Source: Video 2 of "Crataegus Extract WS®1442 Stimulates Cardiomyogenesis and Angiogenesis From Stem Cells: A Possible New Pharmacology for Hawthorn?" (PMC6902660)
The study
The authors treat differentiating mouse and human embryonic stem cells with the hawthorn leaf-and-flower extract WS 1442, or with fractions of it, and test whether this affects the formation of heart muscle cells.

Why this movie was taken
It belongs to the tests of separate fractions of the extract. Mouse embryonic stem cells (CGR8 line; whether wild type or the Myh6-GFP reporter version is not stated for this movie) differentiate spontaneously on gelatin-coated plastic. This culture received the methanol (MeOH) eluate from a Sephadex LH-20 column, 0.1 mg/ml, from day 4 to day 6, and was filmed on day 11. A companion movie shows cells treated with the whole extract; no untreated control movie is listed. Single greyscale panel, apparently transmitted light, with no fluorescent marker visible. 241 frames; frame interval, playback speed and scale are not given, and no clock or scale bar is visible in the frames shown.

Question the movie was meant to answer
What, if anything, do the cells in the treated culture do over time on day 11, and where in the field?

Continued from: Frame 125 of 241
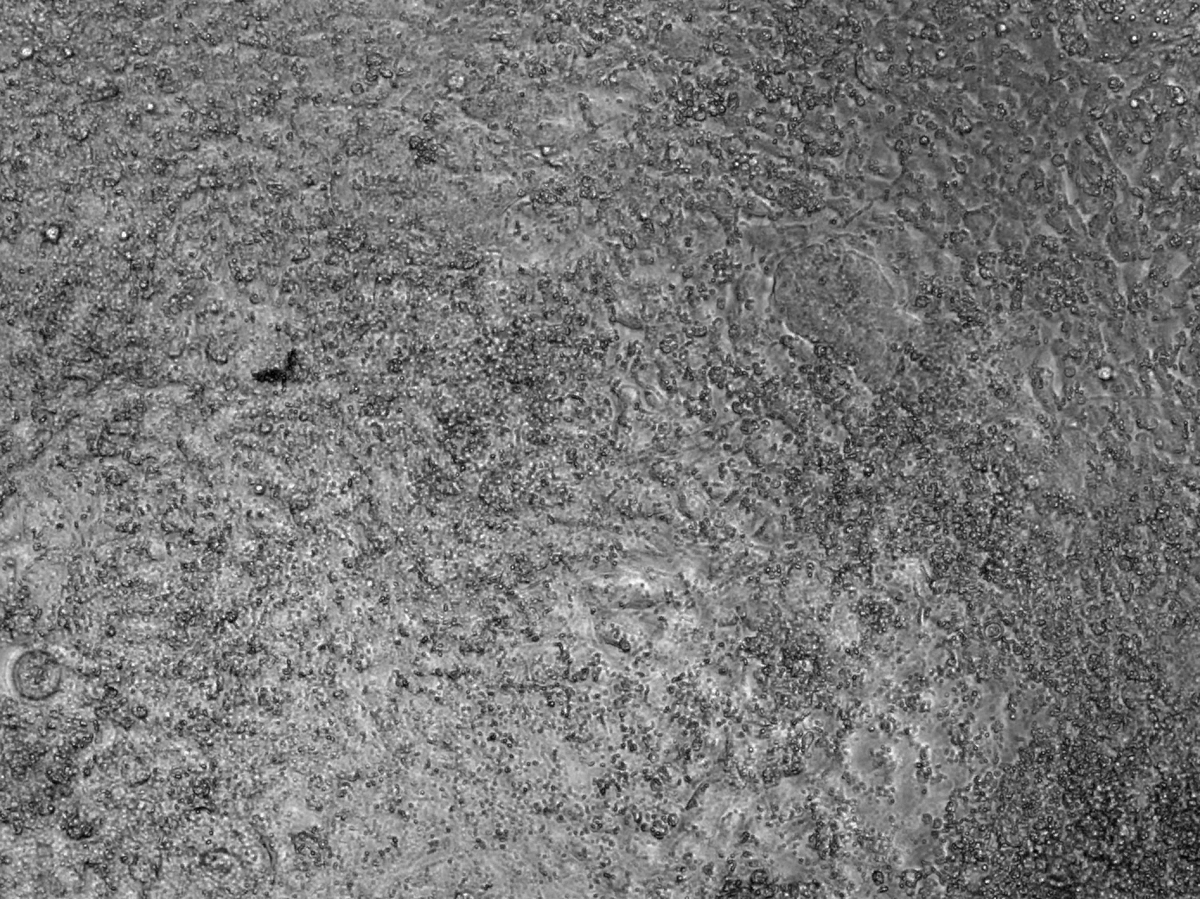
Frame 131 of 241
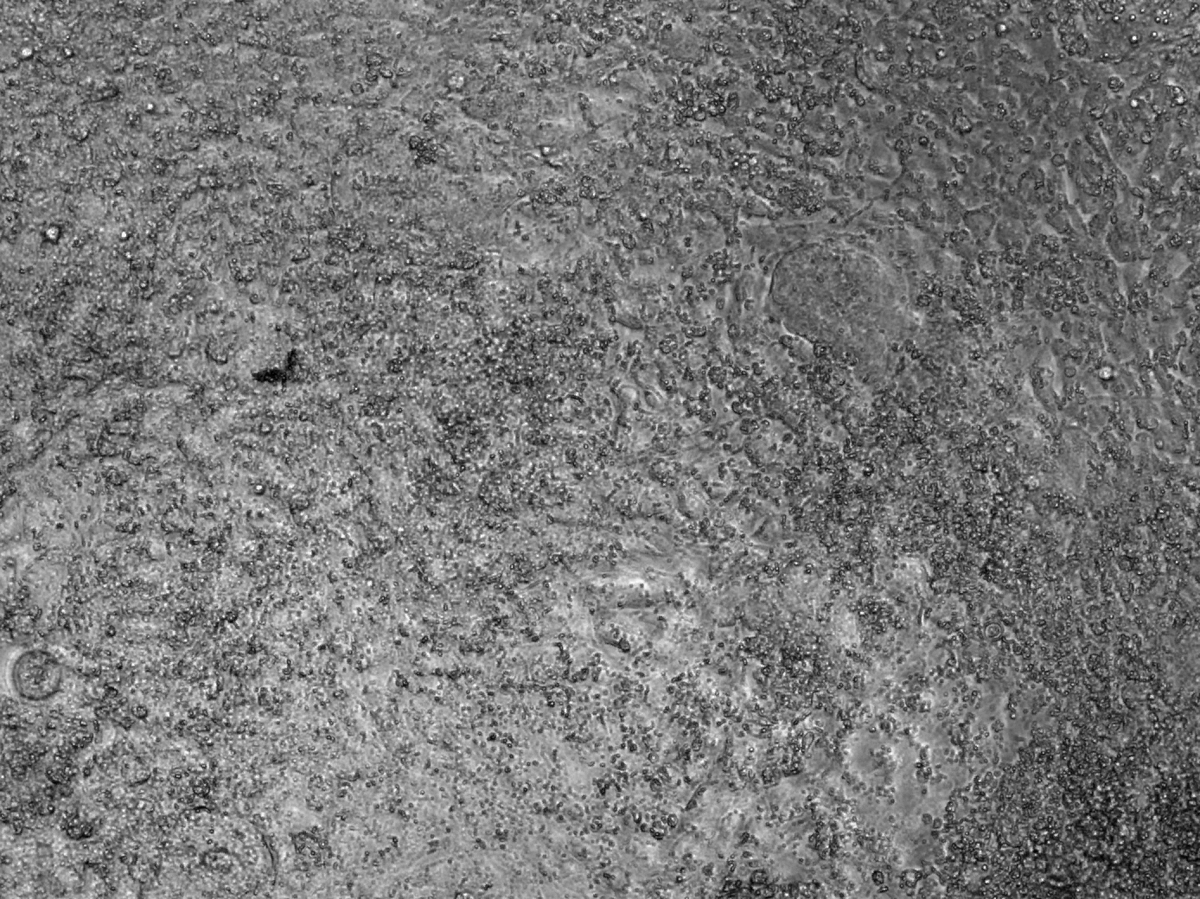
The mound relaxes and contraction passes to the other patches. The mound's rims are apart again by about frame 127. The corner patch is strongest at frame 126, the central granular patch is drawn in at frames 126–128, and the patch beyond the dark clump shortens at frames 127–128. By frame 130 all are still, and they remain so to the current frame.

The central patch again follows the mound, this time by between two and three frames, which falls between its shortest lag after a long pause and its longest after a short gap. The central patch has followed every mound beat so far in the same order. That favours conduction between the two over a chance match of separate pacemakers.

The corner patch moves within a frame of the central patch here, but it has also beaten on its own, so it is probably not driven by the same impulse every time.

As calcium is cleared and crossbridges detach, the stretched layer returns the cells to their earlier positions.

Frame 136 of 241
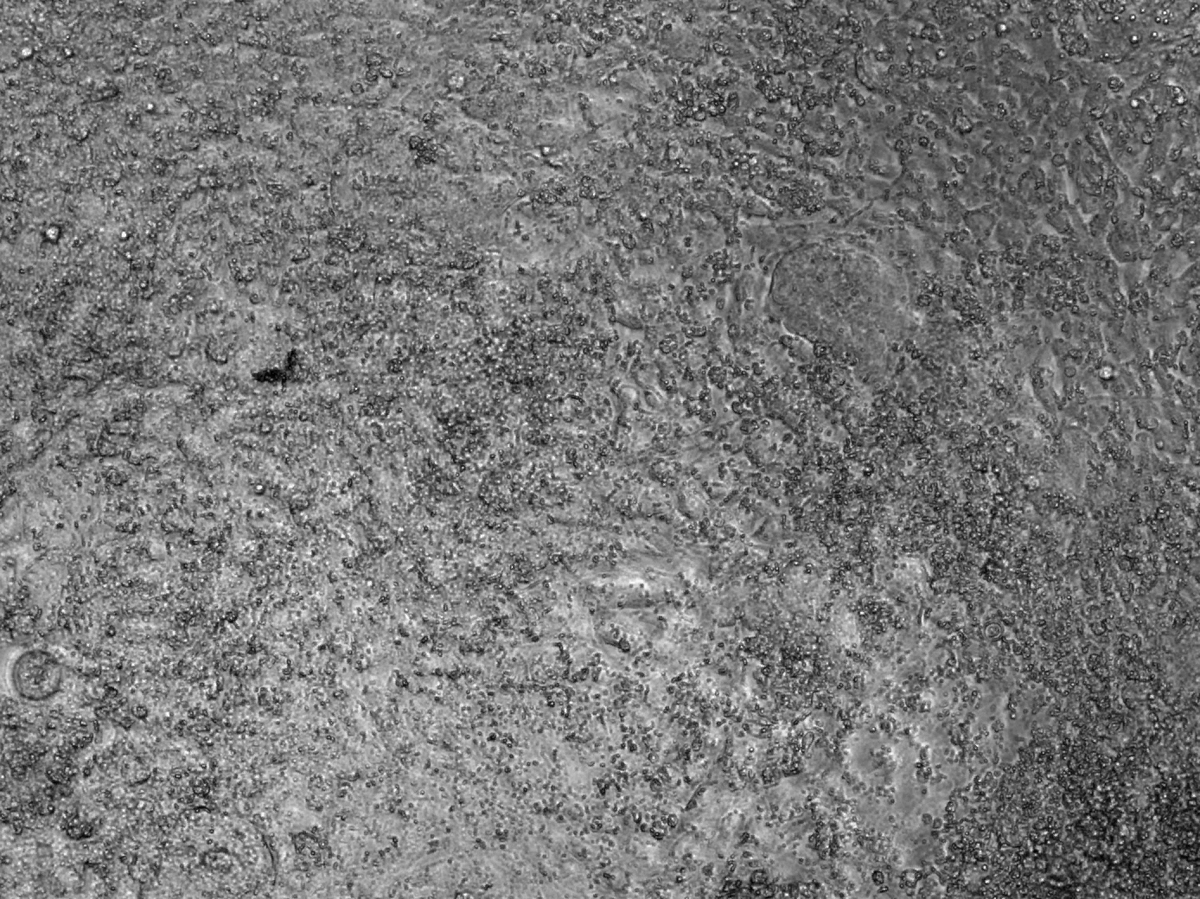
The mound, the central granular patch and the other granular patches rest over these five frame steps. The cells bordering the mound, the looped cells and the ring-like structure keep their positions. In these groups calcium would be low, crossbridges mostly detached and pacemaker currents bringing the membrane back toward threshold.

The spread cells at the margin beyond the mound are the exception: they shorten slightly at frames 135–136, about fifteen frames after their last beat. They have kept close to that pace throughout, which makes them, or a group just outside the field, a likely source of excitation for the mound.

The mound's last onset was about thirteen frames ago. Marginal beats that came twelve or more frames after a mound onset were followed by the mound, and the two that came at about eleven were not. If recovery sets the outcome, this impulse should be able to cross. The mound has not moved yet, as expected from earlier delays of three to four frames after a short rest.

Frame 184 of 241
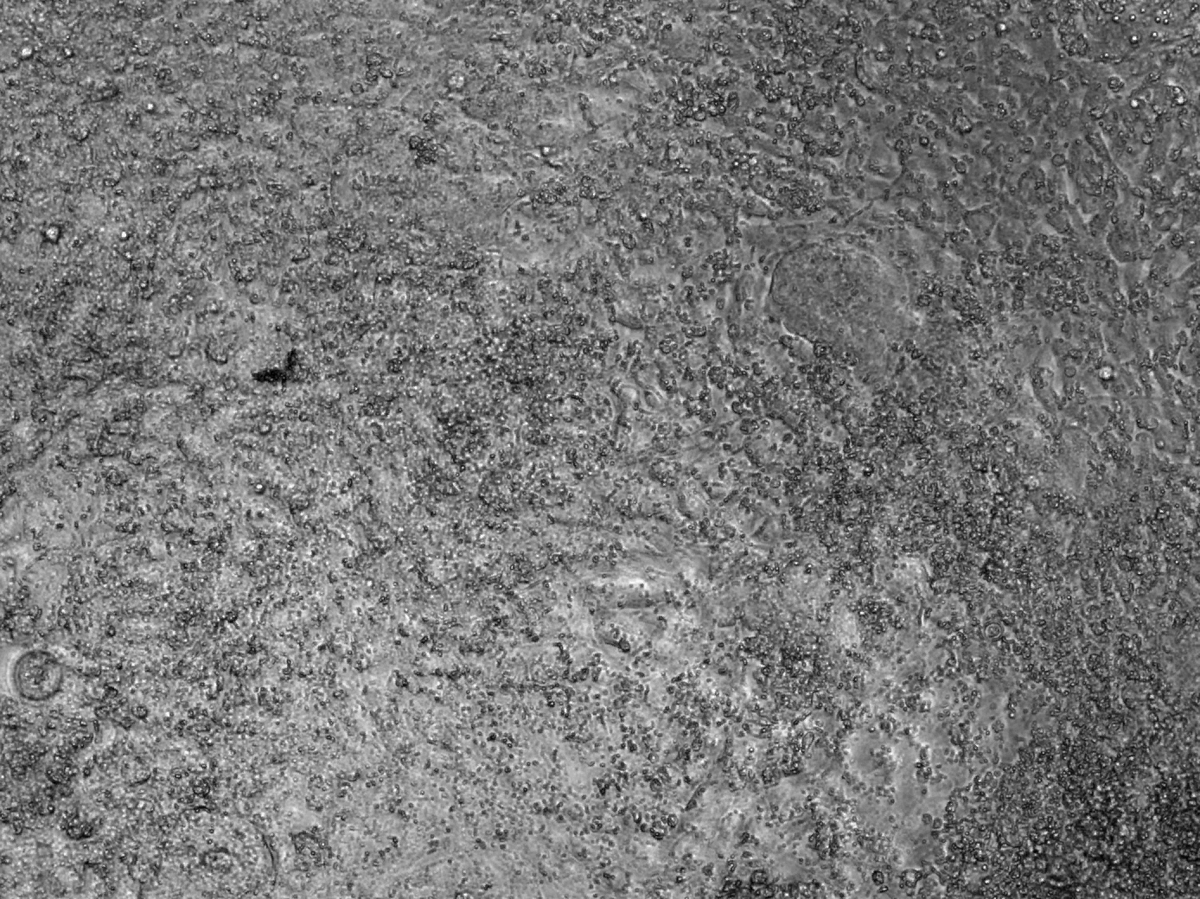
The mound contracts three times in this interval, at about frames 140, 156 and 171, each time three to four frames after the marginal spread cells. The central granular patch follows the first two, at frames 142–144 and 159–161, but not the third, although the mound's own contraction is as strong as before and its neighbours are tugged as usual. Conduction from the mound to the central patch therefore seems to fail once. That third impulse came about eleven frames after the central patch's last onset, sooner than any it followed, and the lag had reached about three frames in the two rounds before. Slowing before a dropped beat resembles the Wenckebach pattern of the heart's conduction system.

The patch beyond the dark clump keeps its own pace, at frames 142, 158 and 174. The corner patch beats at 143 and 161, and the dense dark cells at 140 and 169.

In the current frame the marginal spread cells are shortening while the mound and the central patch rest in their original positions.

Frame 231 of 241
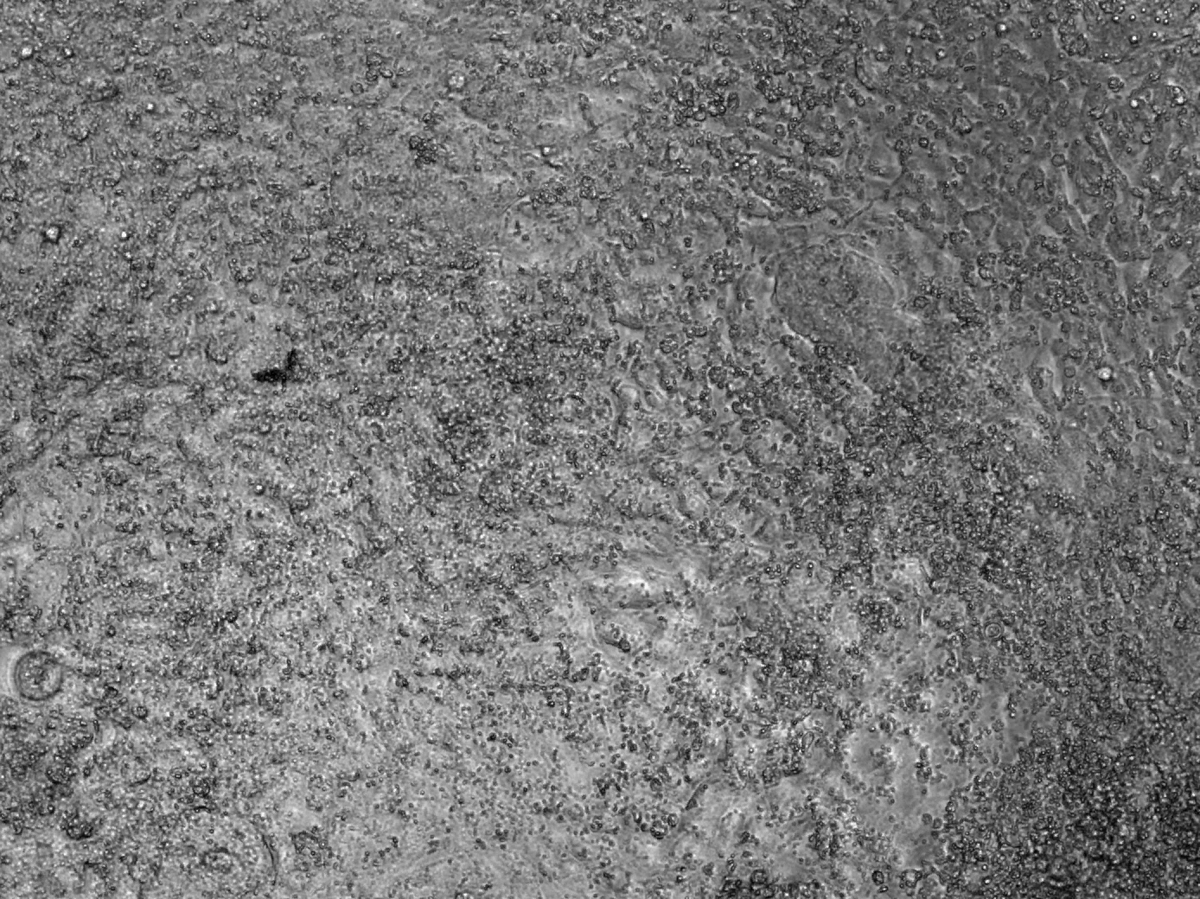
The mound beats three times here, at about frames 188, 204 and 230–231, and skips one. The first two follow the marginal spread cells by three to four frames, and the central granular patch follows each, at frames 189–191 and 206–208. The marginal cells fire again near frame 214, only about ten frames after the mound's onset began, and neither mound nor central patch responds. Around frame 220 the patch beyond the dark clump and the corner patch contract while the mound and the centre stay still. The marginal cells then fire near frame 228 and the mound answers about two frames later, twenty-seven frames after its last onset. In the current frame it is fully drawn in, and the central patch has not yet moved.

This is the third time the mound has missed a marginal beat, and each missed beat came ten to eleven frames after its own last onset. A refractory limit near that value explains the uneven gaps. The central patch also lagged by two frames after its own missed beat and by three when the next gap was short.

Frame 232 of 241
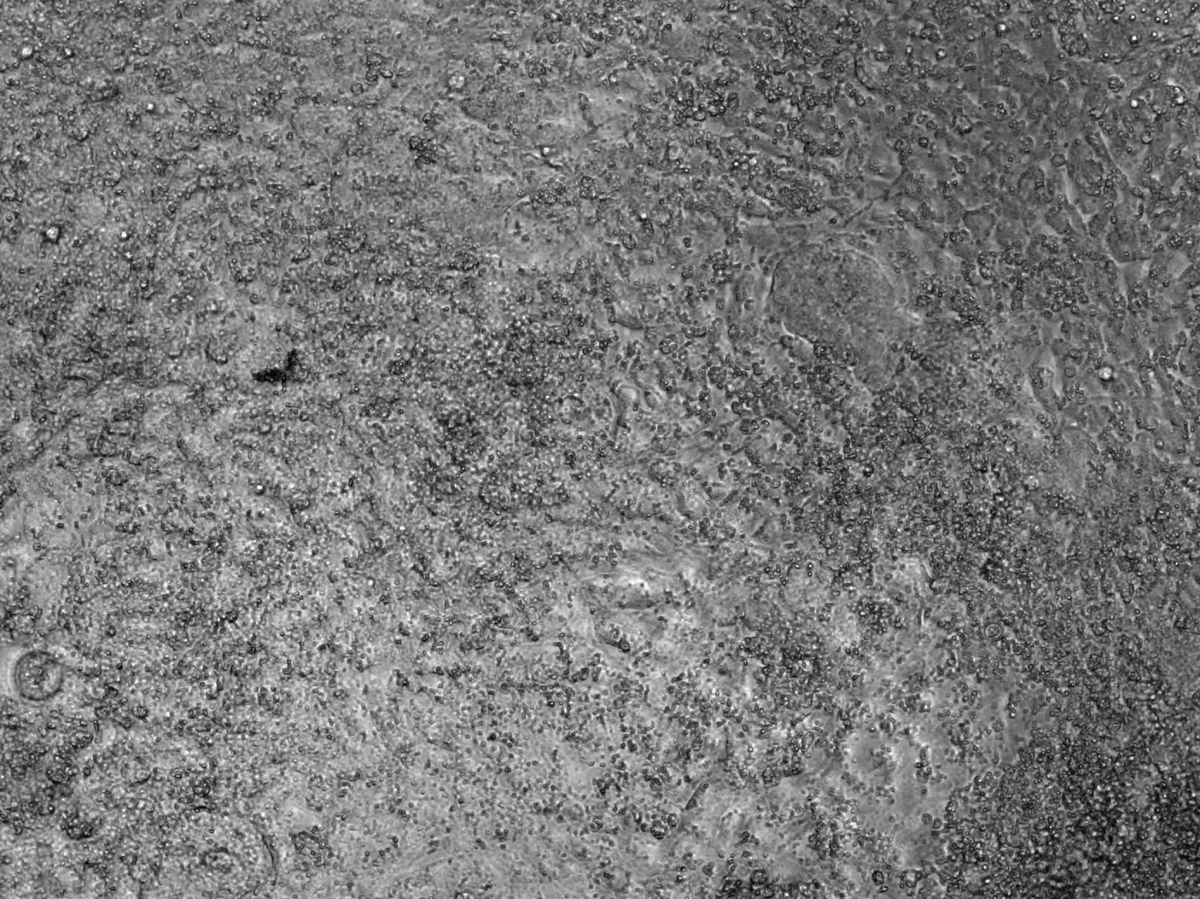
Contraction passes from the mound to the central granular patch within this single frame step. The mound lets go of most of its shortening: its rims move apart, its surface becomes smoother and the pale arc along its far rim fades, although it is not quite at rest. At the same moment the central patch shortens abruptly, its dark clusters on opposite sides pulled toward each other, and the looped cells beside it are tugged slightly inward. The dense dark cells at the margin are also drawn in.

The central patch starts about two frames after the mound did, the short lag seen after earlier long pauses. Well-rested cells, with their inward-current channels recovered, would pass on the impulse quickly. Calcium clearance and crossbridge detachment in the mound and calcium release in the central patch would thus overlap in time.

The quick recoil of one group and shortening of the next, with the ring-like structure still, is local mechanical activity. No voltage or calcium signal is recorded, so conduction remains inferred from timing.

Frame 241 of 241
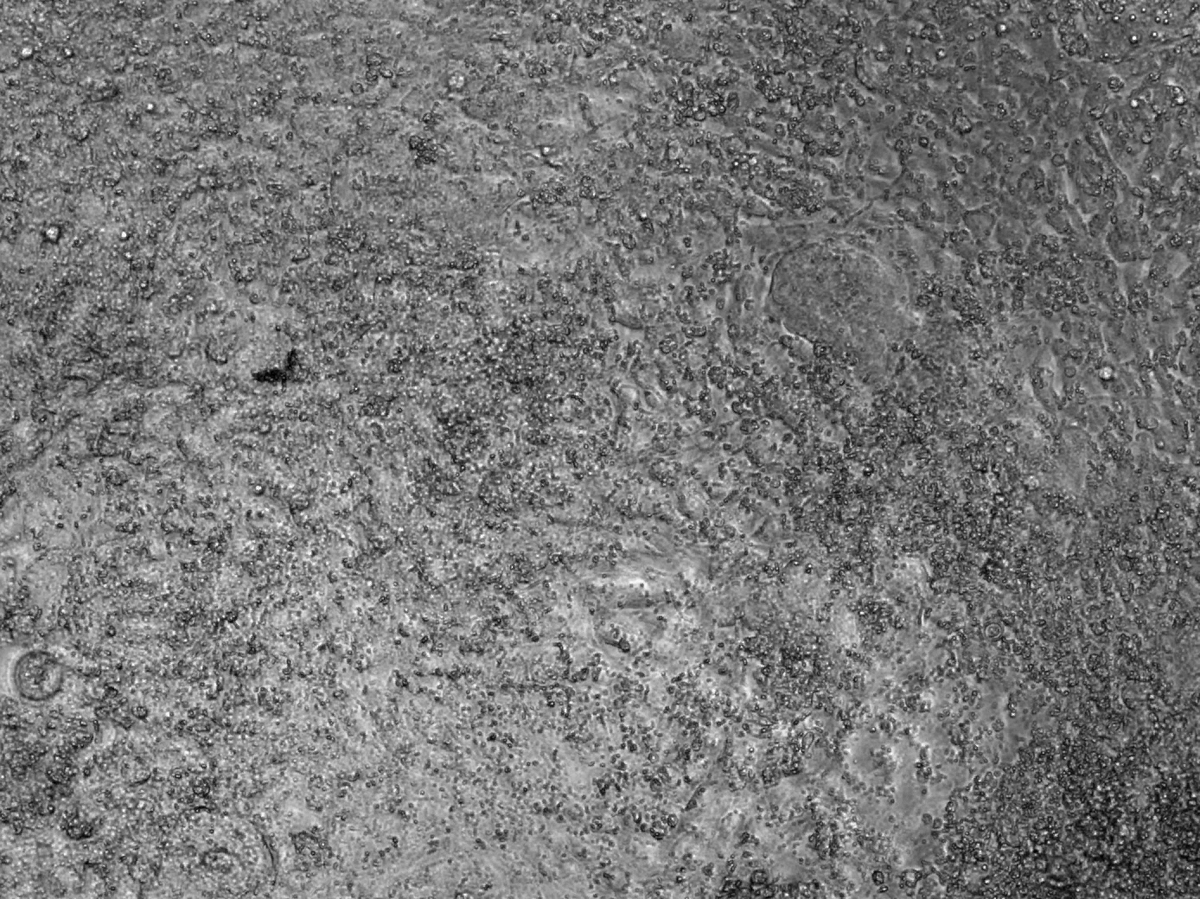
The last round of contractions runs its course and the culture rests until the movie ends. The mound is fully relaxed by about frame 234. The central granular patch is shortest at frame 233 and has recovered by about frame 237. The patch beyond the dark clump and the corner patch contract last, at frames 234–236. After that no patch moves, with calcium presumably low and pacemaker currents rebuilding toward threshold. Cells lie where they did in earlier rests, so the beating leaves no visible lasting deformation.

Over the movie the mound has contracted thirteen times, the central patch twelve, the patch beyond the dark clump sixteen, the corner patch thirteen and the dense dark cells nine. Different counts in neighbouring areas, with opposite sides of each patch drawn inward, exclude video compression or stage movement as the cause.

The culture therefore holds several beating groups, some probably linked by slow and unreliable conduction and others pacing themselves. Contraction points strongly to cardiomyocytes, but no marker identifies them, and crediting the fraction needs an untreated control.

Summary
The day-11 culture is a crowded, uneven layer that contains several separately beating groups. The smooth mound contracts thirteen times (strongest near frames 2, 19, 36, 62, 79, 106, 124, 140, 156, 171, 188, 204 and 231). The central granular patch contracts twelve times, near frames 5, 23, 39, 64, 82, 109, 127, 143, 160, 190, 207 and 233, each time two to three frames after the mound; it misses only the mound beat at 171. A patch beyond the dark clump beats sixteen times, about every fifteen frames; a corner patch thirteen times; a group of dense dark cells at the margin nine times. Spread cells at the margin beyond the mound twitch weakly, also about every fifteen frames.

Each contraction lasts about three frames and pulls opposite sides of the patch together, by roughly 3% in the mound and central patch, before elastic recoil returns the cells to the same positions. The likely cause is coupled cardiomyocytes: pacemaker depolarisation releases calcium, sarcomeres shorten, and calcium reuptake permits relaxation.

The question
The movie answers what the treated culture does and where: it contracts spontaneously and repeatedly, in at least five areas plus the weak marginal group. Inward pull is clear, the ring-like structure stays still, and neighbouring areas keep different rhythms, so drift, focus change and video compression do not explain it. The dark clump and looped cells move little and are probably tugged passively.

No marker identifies cardiomyocytes here, and the missing frame interval prevents a beat rate. The companion culture, given the whole extract, beats almost synchronously across its field, twenty-seven times at about nine frames per beat, so these two fields differ in coordination. Both are treated. Without an untreated control, the movie cannot show that the MeOH fraction caused or increased contraction.

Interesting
The mound may be driven from the marginal spread cells through a weak bridge. It follows them by zero to four frames, later the shorter its rest, and misses their beats near frames 47, 90 and 214, which came ten to eleven frames after its own last onset. One marginal beat after a similarly short rest did get through, so the limit is not sharp. This resembles Wenckebach conduction: delay, then a dropped beat. In human stem-cell-derived heart cell sheets paced ever faster through a narrow isthmus, conduction is also delayed and then fails intermittently (PMC6610482). Confidence is moderate; voltage or calcium imaging, with a gap-junction blocker, would test it.

The central patch behaves the same way toward the mound: its lag is about two frames after a long rest, about three after a short one, and it fails once. Confidence is moderate that conduction links them, because order and lag hold for twelve beats. Cutting the cells between them should uncouple the pair.

The patch beyond the dark clump and the marginal spread cells beat at nearly the same pace, yet their beat-to-beat variations do not match. They are probably two pacemakers with similar rates, though a hidden link outside the field is possible. Confidence is low to moderate; a wider field or a multielectrode array would show it. Troponin staining or the Myh6-GFP reporter would separate contractile from passive cells.

